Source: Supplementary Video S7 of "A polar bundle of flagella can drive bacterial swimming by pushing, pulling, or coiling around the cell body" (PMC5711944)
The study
The authors use high-speed fluorescence microscopy of the soil bacterium Pseudomonas putida, which carries a tuft of several helical flagella at one cell pole, to see how the flagella are arranged and move while cells swim.

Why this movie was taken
It is one of a set of example recordings of single cells. The strain is KT2440 FliC S267C, whose flagellin carries an added cysteine so that the filaments can be stained with Alexa 488 maleimide; its spreading on soft agar was no different from wild type. The dye marks the flagellar filaments, and in most cases the cell body is also slightly stained, to a degree that varies from cell to cell. Single greyscale panel, wide-field fluorescence, close to the cover slip; brighter means more dye in focus. 140 frames; no clock or scale bar is visible in the frames supplied, and the frame rate and pixel size of this movie are not stated.

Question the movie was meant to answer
Where are the flagella relative to the cell body and its direction of travel, how closely are they held together, and does their arrangement or the cell's motion change during the recording?

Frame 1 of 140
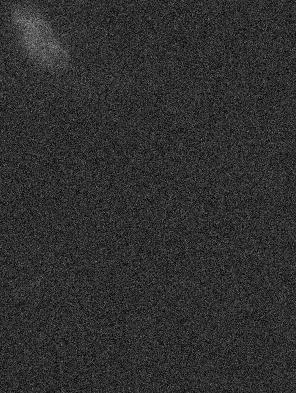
A Pseudomonas putida cell is a rod driven by a tuft of helical flagella rooted at one pole. In bacterial flagella generally, each filament is a stiff helix of flagellin, joined by a flexible hook to an ion-powered rotary motor in the envelope. When the motors of a tuft turn together, the filaments can work as one bundle, and the drag on the turning helices gives thrust while the body counter-rotates. Because the motors can reverse and the helices can bend or change shape under load, a polar tuft could trail and push, lead and pull, or lie back along the body. The maleimide dye on the added cysteine of FliC makes the filaments themselves visible, so the recording can test which arrangement goes with which motion, and whether it switches.

At this moment a single cell lies near one corner of the field, its long axis oblique, and probably above or below the focal plane: it gives only a faint, elongated glow with no sharp filament. That glow probably combines light from the weakly stained body and the flagella, so the flagellated pole and the tightness of the tuft cannot be read yet. One frame also cannot show whether, or which way, the cell is swimming.

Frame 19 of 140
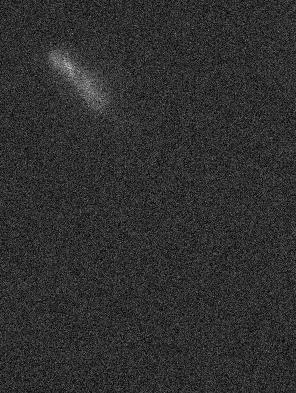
The cell is swimming: its glow advances steadily along its own long axis, away from the corner, by about three quarters of its visible length, with no stop, reversal or sharp turn. Its flagellar motors are therefore probably producing sustained thrust.

The labelled outline changes on the way. It is narrow early on, broadens with a dimmer centre, then flares into a fork at the trailing end, and is a slim, brighter rod again in the current frame. Such quick, reversible changes fit turning helical filaments caught at different phases, with body wobble and focus shifts probably contributing.

A much fainter stub precedes the bright group on the same axis, and nothing like it follows behind. It is close to background in any one frame but travels with the cell, so it is most simply the weakly stained body. The bright filaments then trail the body and push it, and the fork is their free ends briefly splayed. Filaments wrapped along the body would leave no such stub ahead, so wrapping is less likely, and no tuft projects in front. The flagellar root itself is not resolved.

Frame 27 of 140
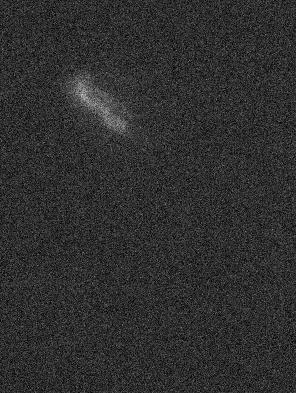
The cell keeps swimming in the same direction, gaining roughly two-fifths of its visible length over this interval with no stop or reversal, so the motors are probably still delivering steady thrust. The long axis tilts slightly from side to side, as expected if the body wobbles while counter-rotating against the flagella.

The trailing fork returns briefly around the middle of the interval, then closes within a frame or so, while the leading end changes from narrow to broad and back. Because the flare recurs during uninterrupted swimming, it fits turning filaments seen at successive phases better than a lasting break-up of the tuft. In the current frame a brighter strand runs along one flank beside a fainter parallel band. These are probably two sets of helical filaments lying side by side in a loosely held tuft. The faint stub of the body still precedes them on the swimming axis, so the body is not hidden between the bands, and the tuft keeps pushing from behind.

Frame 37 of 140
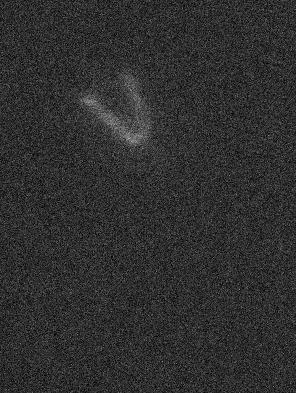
The cell has stopped advancing and its flagellar tuft is coming apart. It creeps forward at first, more slowly than before, and its leading end then holds nearly still over the last few frames. In the same short span, the compact rod broadens, becomes a hollow loop of two bands, and opens into a V of about 45° whose arms meet at the leading end of the filament group.

Both arms are probably groups of filaments: one is straight and lies near the old swimming axis, the other is fainter and slightly curved. The weakly stained body lies beyond their junction, as a faint stub on the side away from both arms. The junction is therefore probably the flagellated pole at the rear of the body, and the tuft that had been pushing is opening behind it. In other work, P. putida often pauses by stopping its motors, and its motors do not always turn in step (PMC9021275). A stop or mismatch could let the filaments separate here, but motor rotation is not resolved. The wide opening and the stall together exceed the earlier brief flares.

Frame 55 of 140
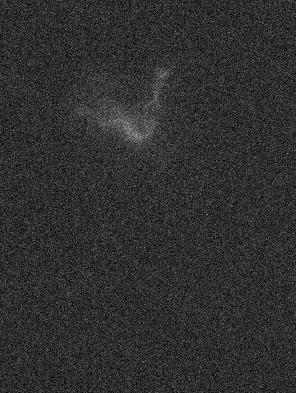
The cell remains stalled while its flagella keep splaying from a nearly fixed pole, so the tuft gives no coordinated thrust. The opening between the arms roughly doubles to about a right angle. The thinner arm swings steadily outward and ends slim and slightly kinked, as a flexible helical bundle might. It alters only gradually from frame to frame, unlike the filaments during the run, so its filaments have probably slowed or stopped turning.

The other arm also tilts outward, and its outer half loosens into faint, diffuse strands, probably several filaments separating or moving within the exposure. A rigid body could not fray like this. The broad, brighter stretch next to the shared base is probably where filaments still overlap near their roots, with defocus adding blur.

The faint stub of the body stays beyond the base and keeps nearly the same direction throughout. Two filament groups therefore leave the rear pole of a body that is no longer being pushed. Motors stopping or slowing out of step could separate them, but their rotation is not visible.

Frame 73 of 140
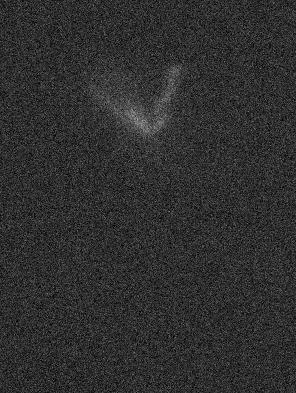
The cell is turning on the spot: its flagella stay splayed from one pole without driving directed swimming, while the faint body beyond that pole swings by about 30°. The two arms rotate the same way, but by less. The shared base creeps by only about a fifth of an arm's length, largely sideways to the old swimming axis. Weak, unbalanced thrust from filaments still turning, or passive drift and rotation, could do this. The opening between the arms stops widening and narrows slightly, while their junction sharpens from a rounded bend into a V.

The broader arm keeps its bright stretch near the base but spreads outward into a diffuse fan. Several filaments sweeping a cone during the exposure would look like this, so some motors are probably still turning, though blur and defocus hide their direction.

The thinner arm has lost its kink and is now nearly straight and even in width. It holds this form over many frames, so it is probably a tight group of filaments turning little or not at all.

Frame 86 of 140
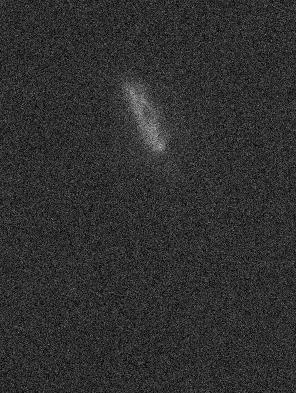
The cell is gathering its splayed flagella into one compact group, and it is starting to swim again. The two arms stay apart at first while their junction rounds into a curve. The thinner arm, sharp for so long, then blurs along its length, as if its filaments had begun to turn within the exposure. A frame or two later both arms close onto a single axis, leaving only faint haze at the sides. Motors restarting, or returning to the same rotation sense, would explain this order, because co-rotating helices are drawn together, though rotation is not resolved.

The brighter rod that results lies between the former arm directions, turned roughly 20° from the broader arm, and by the end it is edging forward with the shared base leading. Both arms merge into one narrow outline, so both were filament groups. The faint body stub lies ahead of the base, close to the rod's axis. The filaments have therefore gathered behind the body in its new direction, placed to push it.

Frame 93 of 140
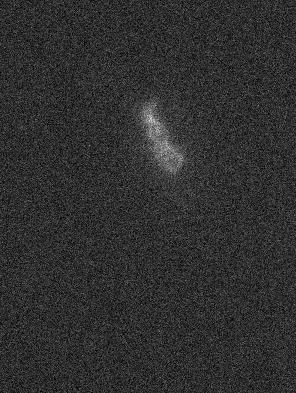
The cell is swimming again: it covers about a third of its visible length over seven frames, with the former shared base still leading. This pace is close to the earlier run, so the regathered tuft is probably giving coordinated thrust again. The stall was therefore a pause between two forward runs led by the same end, with no back-up visible.

The filament group stays together but changes outline almost frame by frame. Its front and rear ends broaden in turn, and a short fork opens at the rear and closes within a frame. As in the first run, this fits turning helices whose free ends trail behind, with defocus adding blur.

The very faint glow ahead of the base travels with the cell and lies on the filament axis, with no matching glow behind, so it is most simply the weakly stained body. A tuft rooted at the rear of the body is pushing it. The first run had the same arrangement, so the cell swam as a pusher before and after its pause, although the root is too poorly resolved to be seen directly.

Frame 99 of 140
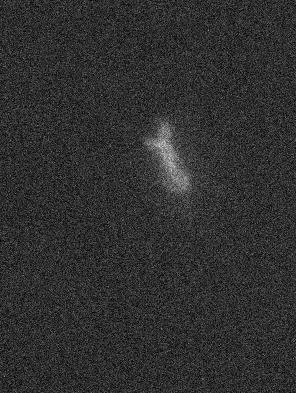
The cell keeps swimming in the same direction, with the same end leading, and gains about a quarter of its visible length over six frames. That is close to its recent pace, so the regathered tuft is probably still giving steady thrust.

The filaments travel together but are not held as one tight strand. The stained group pinches behind a hollow loop at its front, fills in to a solid rod, opens a second hollow nearer its middle, and ends with a clear fork at the rear. Strands of turning helices that are partly out of step would cross and separate like this, with free ends flaring behind; frame-to-frame sampling hides their rotation. Since the cell does not slow, the fork is unlike the splaying that accompanied the stall.

The faint glow ahead of the leading end persists and moves with the cell, as a dim body pushed by a trailing tuft would. With the body in front, the hollows are gaps between loosely bundled filaments and not an unstained body enclosed by them.

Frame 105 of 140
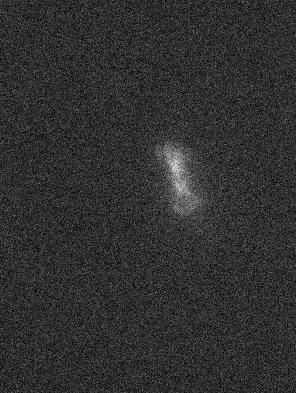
The cell keeps swimming along the same path with the same end leading, gaining roughly a quarter of its visible length in six frames, so the filaments are still delivering steady thrust.

The new clue is order in how the filaments separate. They split apart at the front, close into a narrow rod, open a hollow near mid-length, and then flare into a fork at the rear, which shuts by the next frame. The previous interval ran through a similar series, and a front bulge with a dimmer centre is now back. Such a roughly four-frame repeat suggests helical waves running from the front toward the free ends behind, as thrust-producing rotation would require. Sampling this coarse could still alias the true rate or direction.

Rearward waves along a trailing tuft would push the body forward, which fits the faint body glow that recurs ahead of the filaments. In other work, P. putida pushes when its bundle turns counterclockwise (PMC9765564); the sense of rotation is not visible here.

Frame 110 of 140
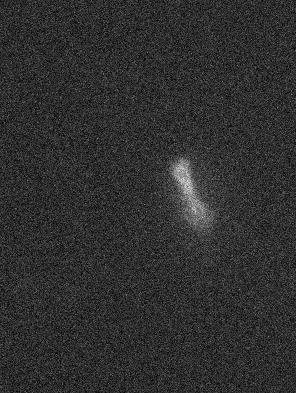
The cell keeps swimming along the same path with the same end leading, covering about a quarter of its visible length in five frames. The regathered tuft is therefore probably still giving steady thrust, with no sign of a second stall.

The filaments again change shape from front to rear. The front bulge shrinks as a wavy bright strand appears along the group, the rear flank then broadens with a small side spur, and the filaments close into a straight, narrow rod before the front widens again. The wavy strand fits a helical bundle, and the order loosely supports the rearward waves suggested earlier. However, the repeat is now nearer five frames and no clear rear fork forms, so the four-frame rhythm was not exact, as coarse sampling or filaments turning at slightly different rates could explain.

A faint glow still precedes the filaments on the same axis in several frames, favouring a dim body pushed by the tuft, though its outline and the filament roots remain unresolved.

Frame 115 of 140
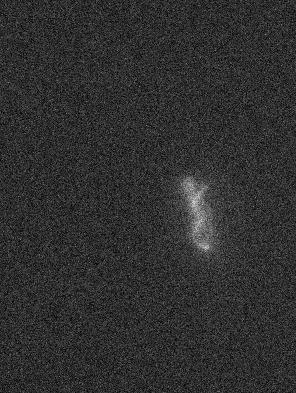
The cell keeps swimming along the same path with the same end leading and gains about a quarter of its visible length in five frames, so its flagella are probably still delivering steady thrust.

The filaments are loosely held behind. After closing into a narrow rod, they let a short strand project near the rear on one flank; it is gone in the next frame, and a rear fork then opens toward the opposite flank. A free filament end carried around by rotation would appear on alternate sides like this, although two different filaments are possible.

The front widens twice and now shows a dimmer centre closed at the leading end by a bright curve. Separated helices that converge toward a common root would look like this, with the curve being one filament crossing over near its base. The faint glow ahead is hard to find in the last two frames, but it is near background in any single frame, so its loss there says little. Over the run it keeps travelling ahead of the filaments, and a tuft pushing a dim body remains the better reading.

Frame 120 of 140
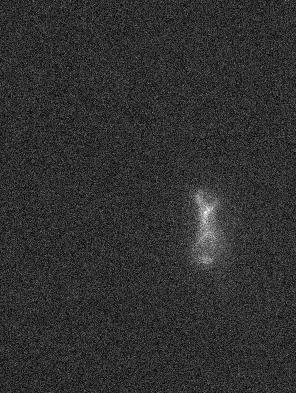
The cell keeps swimming with the same end leading, gaining about a fifth of its visible length in five frames, so its flagella are probably still delivering thrust, with no renewed stall.

The filaments now repeat a whole pattern. The earlier front opening moves to mid-length, and a short strand then flares at the rear on one flank. The group closes into a rod before its front widens again, and the current frame restores the rear fork, bright crossing and capped front hollow of five frames ago. This strengthens the case for turning helices with apparent rearward waves, although aliasing remains possible. The long axis also swings and partly returns, as body wobble would produce.

The faint glow reappears ahead of the filaments in several frames, as expected of a dim body pushed by a trailing tuft. The capped front hollow lies behind that glow, so it is more likely helices crossing near their roots than filaments bending around a front pole.

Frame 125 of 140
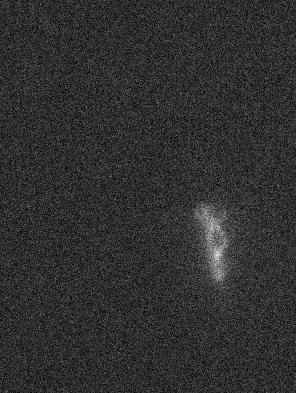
The cell keeps swimming with the same end leading, gaining about a fifth of its visible length in five frames, so the other filaments probably sustain thrust even as one strand briefly separates. The front hollow first lengthens into a broad loop, which then opens at the rear. This leaves a strand leaning away on one flank, its free end clear of the main group and its other end converging with it toward the front. One frame later only a short side spur remains, and then it is gone. A small opening follows on the opposite flank.

This fits a filament, or a few, turning out of step with the rest, with roots at the front of the group and free ends behind. The order again suggests rearward waves, but the current frame does not restore the fork and capped hollow, so the exact five-frame repeat I proposed does not hold.

The faint glow ahead recurs, clearest beside the loop. With the body there, the front end of the group is the body's rear pole, and the loose tuft pushes from it.

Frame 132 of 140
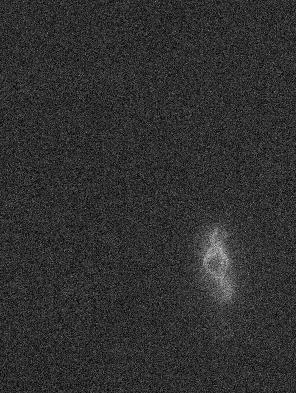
The cell keeps swimming with the same end leading, gaining about a quarter of its visible length in seven frames, at about its earlier pace. The filaments still deliver thrust without being held tightly.

The rear fork and capped front hollow return one frame after the strict five-frame beat predicted. The hollow then widens into a loop along most of the group. The loop opens, and a strand stands far out on one flank, its bright free end reaching sideways by more than a third of the group's length while its base joins the group nearer the front. A frame later only a trace of it remains. At least one filament is therefore briefly far out of step, yet the cell swims on. A slim opening follows in the rear half, and the group thickens into a rod, before strands now enclose a compact mid-length hollow and converge at both its ends. An approximate five-to-six-frame recurrence survives. It fits helices turning at slightly different rates, with aliasing still possible.

The faint glow ahead of the filaments, present again now, continues to mark a dim body pushed by a loose trailing tuft, so the hollow is probably a gap between filaments.

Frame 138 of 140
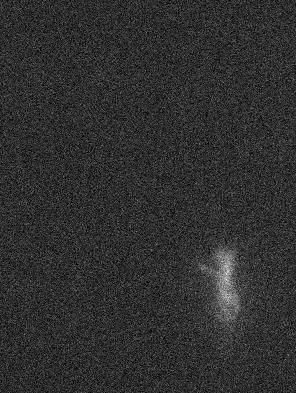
The cell keeps swimming with the same end leading, advancing about a quarter of its visible length in six frames. Its loose flagellar group is therefore probably still delivering steady thrust, with no sign of another stall.

The filaments give their clearest evidence of turning so far. A short strand stands out near the rear on one flank, a fork opens toward the opposite flank two frames later, and the first flank's strand returns in the current frame, five frames after it first appeared. Free ends carried around the axis would alternate like this. Over the last three frames, a hollow at the front gives way to a larger loop farther back and then to the rear spur, again suggesting rearward helical waves. The approximate five-frame recurrence holds, but aliasing could still hide faster rotation.

A faint glow extends ahead of the filaments in most frames, on their axis. This supports a dim body pushed by a trailing tuft, although the roots themselves are not resolved.

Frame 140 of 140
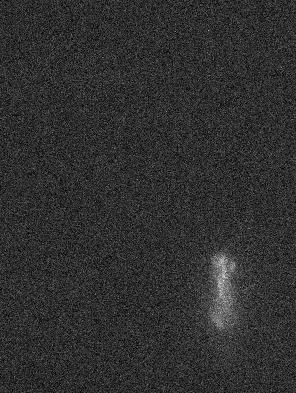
The cell is still swimming with the same end leading as the recording ends, gaining about a tenth of its visible length in two frames, so its flagella probably still supply steady thrust. The strand on one rear flank folds in as the group closes into a narrow rod, and a short knob then stands out at the rear on the opposite flank. It appears two frames after that strand and five after the last fork on that side, as free ends carried around by rotation would, although aliasing remains possible. The broad leading end also shifts from one flank to the other, fitting turning helices or body wobble.

The faint glow has kept ahead of the filaments, as a dim body pushed by a loose trailing tuft would. Over the whole movie, the cell ran as a pusher, stalled while its flagella splayed widely and its body turned, then regathered them and ran on at about the same speed with no visible reversal. What the motors did during the pause is not shown.

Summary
*Pseudomonas putida* swims by rotating a polar tuft of helical flagella; rearward-travelling helical waves give thrust while the body counter-rotates. Time is given in frames because the frame rate is unstated. From frame 1 to the mid-30s, the cell swam steadily along its long axis, its dye-marked filaments trailing a very faint body as a changing rod that forked briefly. By frame 37 it had stalled, and two filament groups swung apart from a shared base at the rear of the body, reaching about a right angle by frame 55. They stayed splayed until about frame 80, while the base barely drifted and the faint body beyond it turned by about 30°. The arms then closed onto one axis within two or three frames, and swimming resumed by frame 86 with the same end leading. The new path lay about 15° from the first run, and the filament axis about 25° from its earlier direction. From frames 86 to 140 the cell advanced about four-fifths of a filament-group length per 20 frames, the same speed as before, while its loose tuft repeatedly opened and closed and its path bent gradually to the right. Motors that stopped or fell out of step, followed by restored co-rotation, probably explain this sequence, but no motor rotation was resolved.

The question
The movie answers most of it. The cell swam as a pusher in both runs. A faint stub, somewhat under half as long as the filament group, travels ahead of the filaments on their axis in both runs, with nothing comparable behind, and lies beyond the shared base during the stall. It is most simply the weakly stained body. In this paper's example of wrapped swimming no such stub precedes the bright outline, whereas in its pusher with frequent stops the body does lead. The root itself is not resolved. The arrangement changed with motion: gathered filaments during runs (frames 1–34 and 83–140) and wide splaying during the stall (frames 36–81). The tuft need not be tight to propel the cell, since forks, loops and single strands appear during steady swimming (frames 99, 120, 122, 128, 138). No reversal was seen, and no switch to pulling or wrapping.

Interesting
1. The faint body turned by about 30° while the tuft was splayed, mostly between frames 50 and 70, before thrust resumed. Splaying may be a way to reorient without backing up. I am fairly confident of the turn, but unsure whether filaments still moving or passive rotation caused it. Tracking many pauses, in wild type and in chemotaxis mutants with altered motor switching, would test this.

2. The tuft separated into two unlike groups that stayed apart for tens of frames, then merged quickly. One arm stayed sharp and changed slowly, as if its filaments had nearly stopped, while the other was a diffuse fan, as if some still turned. The sharp arm blurred just before the merger, perhaps as its motors restarted. In other work P. putida motors often pause and are not always in step (PMC9021275). The separation is clear; the cause is a guess. Faster imaging of sparsely labelled filaments, with a separate body dye to locate the roots, could reveal each filament's rotation.

3. During the second run, forks and side strands recurred about every four to six frames, with no loss of speed, and shape changes ran mainly from the front of the tuft to the rear. Loosely coupled filaments turning at slightly different rates could do this, so tight bundling may be unnecessary for thrust. I am moderately sure of the recurrence, which is irregular, but aliasing could falsify its rate and direction. Higher frame rates, and changing medium viscosity to slow rotation, would test it.

